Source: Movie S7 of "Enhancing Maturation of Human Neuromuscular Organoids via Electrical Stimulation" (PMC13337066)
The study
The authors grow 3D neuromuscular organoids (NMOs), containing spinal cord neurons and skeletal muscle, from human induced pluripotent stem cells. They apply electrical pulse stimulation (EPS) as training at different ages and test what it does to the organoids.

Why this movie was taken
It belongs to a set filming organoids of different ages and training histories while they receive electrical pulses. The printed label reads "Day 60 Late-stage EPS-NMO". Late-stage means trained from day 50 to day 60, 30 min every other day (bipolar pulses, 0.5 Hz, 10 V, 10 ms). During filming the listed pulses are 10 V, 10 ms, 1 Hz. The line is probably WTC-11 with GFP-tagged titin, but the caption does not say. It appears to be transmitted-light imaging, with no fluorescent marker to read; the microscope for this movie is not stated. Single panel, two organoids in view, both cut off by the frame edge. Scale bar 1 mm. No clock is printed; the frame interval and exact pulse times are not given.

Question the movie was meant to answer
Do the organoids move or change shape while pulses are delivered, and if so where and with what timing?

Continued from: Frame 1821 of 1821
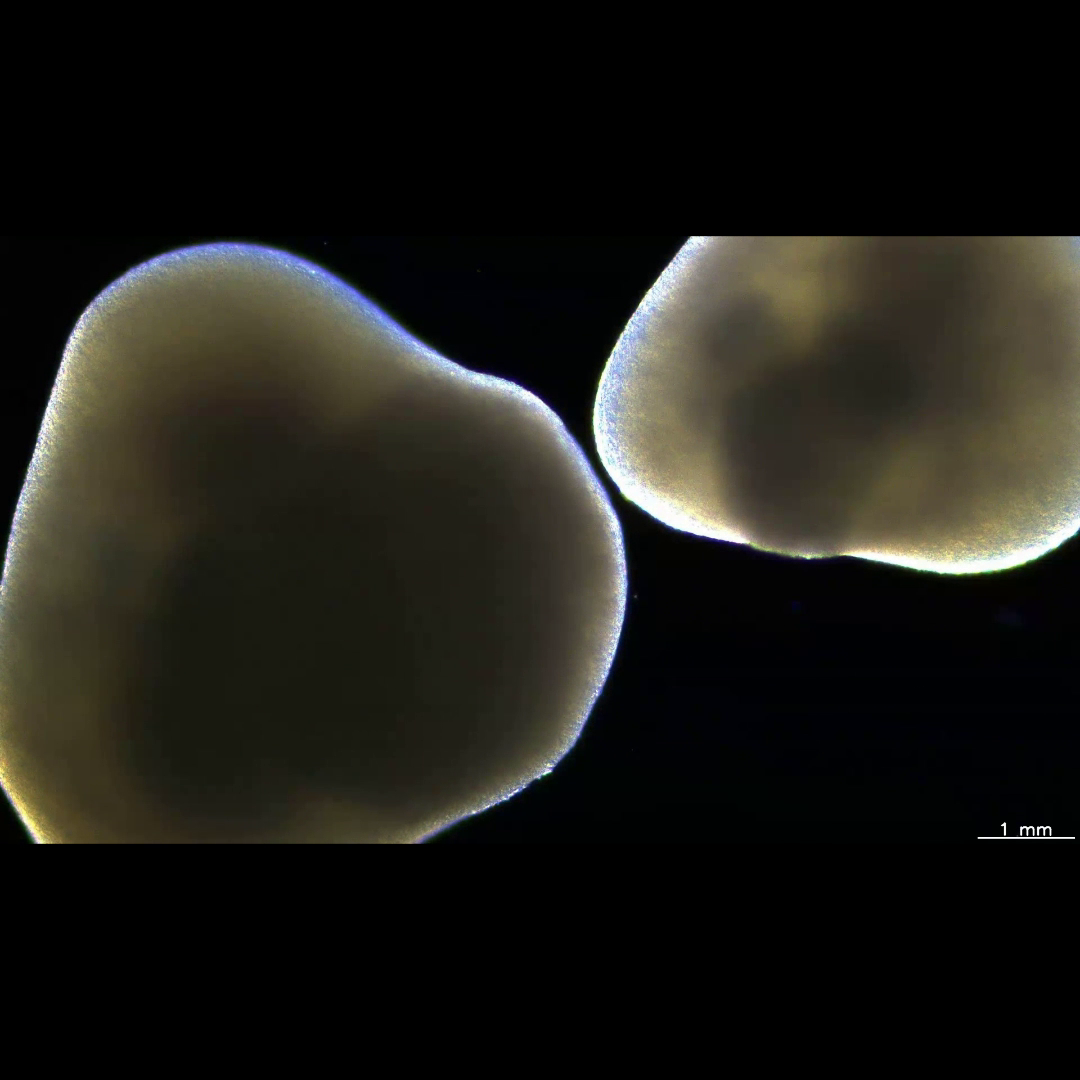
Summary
In each organoid, pulses can excite motor axons, which release acetylcholine onto muscle, or depolarise fibres directly. Calcium release then shortens sarcomeres, and the force deforms or shifts surrounding passive tissue. Before the stimulation label appeared (just after frame 333), neither organoid moved beyond a slow creep. Between 337 and 341 both jerked together, the largest movement in the film, with margins displaced by 20-70 µm. Both then beat about every 30 frames to the end, nearly 50 beats without an evident skip. If the film runs near 30 frames per second, this is 1 Hz. On each beat the larger organoid's convex flank moved out by roughly 20 µm while its far margin moved in by about 15 µm, so it shifted as a body as well as deforming. The neighbour's free lower edge drew inward by about 15 µm early and 10 µm late. The beats stayed separate, so calcium reuptake and cross-bridge release probably kept pace. The flank rested up to 35 µm inside its pre-pulse line early on and regained it by about 1100; the neighbour's lower edge stayed 10-15 µm in throughout.

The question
Largely answered. Both organoids move during stimulation, starting at 337-341 and repeating every 30 frames; 1-333 is the still baseline, 337-389 shows the first two responses, and 909-941 and 1237-1361 show clear consecutive beats. The larger organoid failed to relax fully on one beat, near 1390-1410. Compression does not explain the rhythm, which is absent before the label and differs from the compression steps, about 72 frames apart. Frame rate and pulse times are not given. The neighbour moves mostly as a body, so it may contract itself or be carried along. The film alone cannot separate nerve-driven from direct activation or show a training effect: day 30 and untrained day 50 organoids in the same set also lurch at pulse onset and then move on a 30-frame rhythm.

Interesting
1. The first pulses shift both tissues to a new resting shape on which the beats ride, and only part of it recovers. Sustained tension could do this, as could passive resettling of tissue that is free to move. Sure of the shift, unsure of the cause. Film the end of the train, and repeat with myosin blocked.

2. Both organoids follow the rhythm but with different time courses. The flank peaks within about 2-4 frames of onset and is half recovered about 7 frames later, roughly 0.2 s at 30 frames per second; the neighbour peaks at 4-8 frames and recovers over nearly the whole cycle. Engineered human muscle takes about 0.11 s to peak and 0.15 s to half relaxation [PMC9745484], so the flank is only somewhat slower. Slow calcium reuptake or myosin could explain the neighbour, as could viscous recoil or being pushed by the larger organoid. In the untrained day 50 film a second organoid close by scarcely moves on the beat, so being carried is not inevitable. Film each organoid alone with calcium imaging.

3. Nerve or muscle? In the study's curare film (untrained day 60, 10 nM), paced motion continues at roughly two thirds or more of its earlier size after the curare label. That is compatible with direct muscle activation, but the block may be incomplete: other human neuromuscular cultures were blocked with 10 µM [PMC10730704]. Low confidence. Repeat with a proven blocking dose in trained and untrained organoids.

